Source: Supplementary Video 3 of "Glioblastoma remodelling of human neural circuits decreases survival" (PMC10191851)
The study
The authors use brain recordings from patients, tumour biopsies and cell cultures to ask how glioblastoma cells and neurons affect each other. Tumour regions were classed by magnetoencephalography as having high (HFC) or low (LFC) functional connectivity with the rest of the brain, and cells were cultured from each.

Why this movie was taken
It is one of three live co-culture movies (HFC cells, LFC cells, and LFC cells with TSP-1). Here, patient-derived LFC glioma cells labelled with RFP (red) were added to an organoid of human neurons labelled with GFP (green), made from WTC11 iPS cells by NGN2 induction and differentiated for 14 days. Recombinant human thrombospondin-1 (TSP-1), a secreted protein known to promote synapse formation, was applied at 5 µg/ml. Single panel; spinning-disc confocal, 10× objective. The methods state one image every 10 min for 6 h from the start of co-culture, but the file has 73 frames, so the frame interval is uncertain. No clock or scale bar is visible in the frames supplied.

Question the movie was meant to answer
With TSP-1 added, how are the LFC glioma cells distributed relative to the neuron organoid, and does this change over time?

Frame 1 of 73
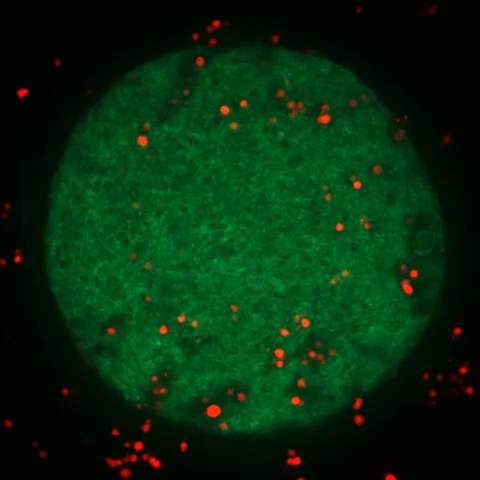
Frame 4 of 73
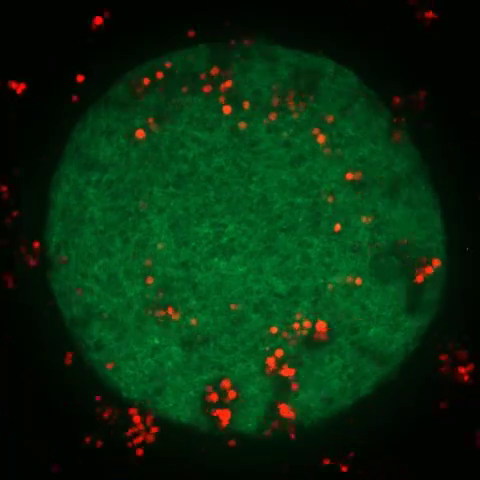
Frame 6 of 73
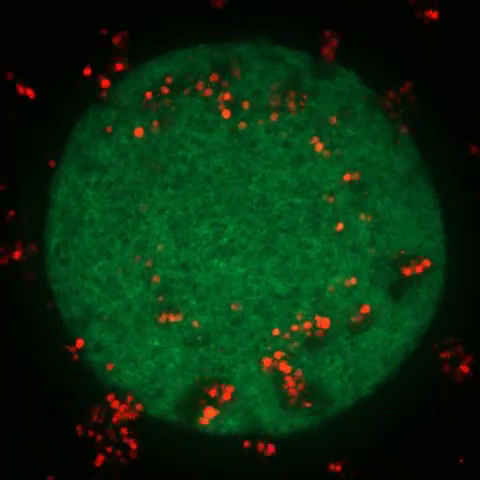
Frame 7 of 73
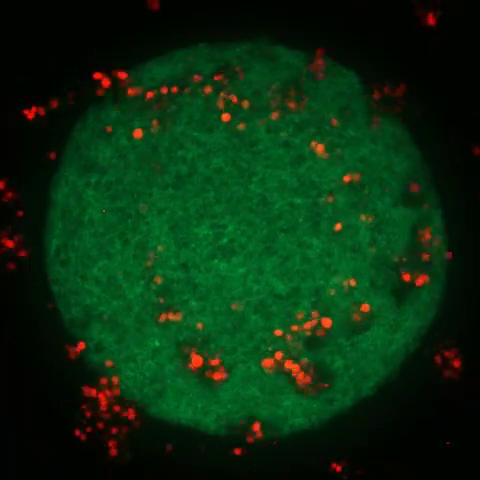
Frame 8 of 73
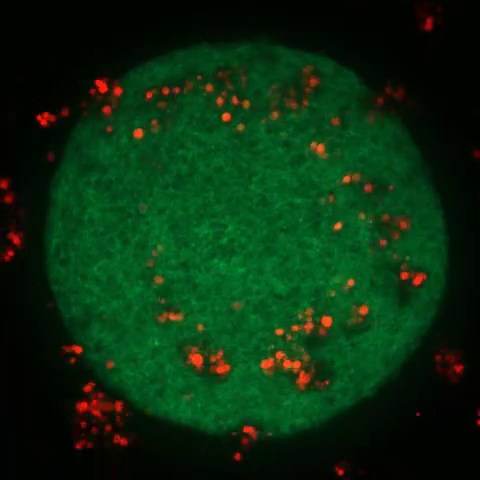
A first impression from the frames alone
An inner stop line is present from the first frame and is hardly crossed afterwards. Seen: at frame 1 the innermost glioma cells already outline a loose ring around an almost empty centre. Later arrivals stop at or outside roughly this line. The lower-margin clumps slide inward by frame 7 and then line up in a row that holds to the end. Inference: a boundary that exists before cells could have crawled, and does not move as numbers grow, looks like a physical contact line, such as the place where the organoid meets the well floor. It would then not be the front of an invading population, and peripheral residence would mostly report organoid geometry. A stable adhesive or repulsive difference between central and marginal neurons is the alternative.

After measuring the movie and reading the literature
Tumour cells start outside an empty organoid centre
In three of three movies, with or without the synapse-promoting protein, tumour cells added to a ball of neurons already leave its centre nearly empty in the first frame and only a few enter later, perhaps because the ball rests on the dish there, which no side view has tested.

Two things are untested: whether the organoid touches the dish at its centre, and how long after mixing frame 1 was taken. There is no z-stack, bead or fixed-cell control. What follows is therefore a distribution that was measured and a cause that was inferred.

Glioma cells avoid the middle of the neuron organoid from the first frame. Inside 0.47 of its radius lie 2 of 65 cells in the TSP-1 movie, 0 of 86 with HFC cells and 1 of 34 with LFC cells alone. Treating clumps as single events leaves the deficit strong in two movies and weak in the third (p=0.0005, 5e-8, 0.013). A stricter empty-circle test is passed only by HFC. Since 2 of 2 movies without added TSP-1 share the deficit, TSP-1 need not cause it.

It is not a sharp or fixed line. Sector by sector the TSP-1 movie's inner edge starts anywhere from 0.34 to 0.73. Cells inside rise from 2 to 11, 0 to 9 and 1 to 5; processes reach in, and one HFC cell crawls to 0.13. My tracks are fragments and undercount such entries. Pile-up at the edge is present only in the TSP-1 movie.

I still favour a closing gap under a resting organoid, at about 60%. Central neurons are stillest, and away from glioma this remains clear in the TSP-1 movie but is slight in LFC. Green dims beside glioma cells increasingly outward in both LFC movies, and not at cell-free sites of equal radius. Several results go against it: HFC shows almost no such dimming; stillness has no step; the void in the TSP-1 movie is off-centre from the stillest area; clump size does not follow radius; and a rigid ball touching at a point would exclude cells only to 0.26-0.32. Cells hidden above the centre, or less adhesive central neurons, remain possible.

Fig. 2f shows the empty centre without comment in the passages read. The paper's integration value is red fluorescence inside the organoid outline, which cannot separate cells beneath from cells within; two-week sections do show cells inside. PMC8225809 uses a similar outline measure. What is added here is the radial count in three movies: a caution for reading these movies, not new biology.

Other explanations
1. Optical: cells above or deep in the centre are hidden by the organoid or out of section, about 20% as main cause. Cell width is steady from 0.3R to beyond 1R (7.0-7.3 px, main); planted cells test the image only, not depth. Not excluded.
2. Central neurons less adhesive or repulsive, about 12%. Would also give 3 of 3. Against: present at frame 1; late entry of cells and processes. Not excluded.
3. Sparse sampling of a gradient that merely thins toward the centre, about 6%: main and LFC empty circles are within the random range, and HFC density falls steadily inward (132, 137, 84, 72, 0 per unit area).
4. Invasion front at frame 1, about 2%. A slow later advance is real (2 to 11, 0 to 9, 1 to 5).
5. TSP-1 as the cause: contradicted by 2 of 2 movies without added TSP-1.

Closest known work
Nearest opened: PMC10191851 itself, whose Fig. 2f shows the empty centre; left as new is only the radial measurement in three movies and the frame-1 presence without TSP-1. PMC8225809 (opened by keyword): counts red immune cells inside the spheroid outline on confocal maximum projections; same kind of measure, no empty centre discussed in passages read. PMC13542853 (opened by keyword): glioblastoma cells accumulate at and enter the organoid boundary; no floor-contact test in passages read. PMC11887666 (opened by keyword): tumoroid fused to organoid with time-lapse; different geometry. PMC12098748 (opened by keyword): TSP-1 follow-up, 'organoid' only in a reference. PMC11456528 (abstract only): depth loss of signal up to about 70% in glioblastoma clusters, relevant to rival 1.

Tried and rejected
Detection failure (planted images 15/15, 15/15, 13/13). Drift (central texture shift at most about 2.5 px). Sharp texture step at the line: sought, absent. Clump size as a wedge gauge: dropped as support, because medians do not trend and LFC is not monotonic. Void and stillness sharing a centre: did not match in main. Empty-circle test: passed only by HFC. Point-contact sphere: too small. Tracks as a crossing census: fragmented. A check failed and was rerun as a check. A stationary bright spot near 0.49R in HFC may be debris.

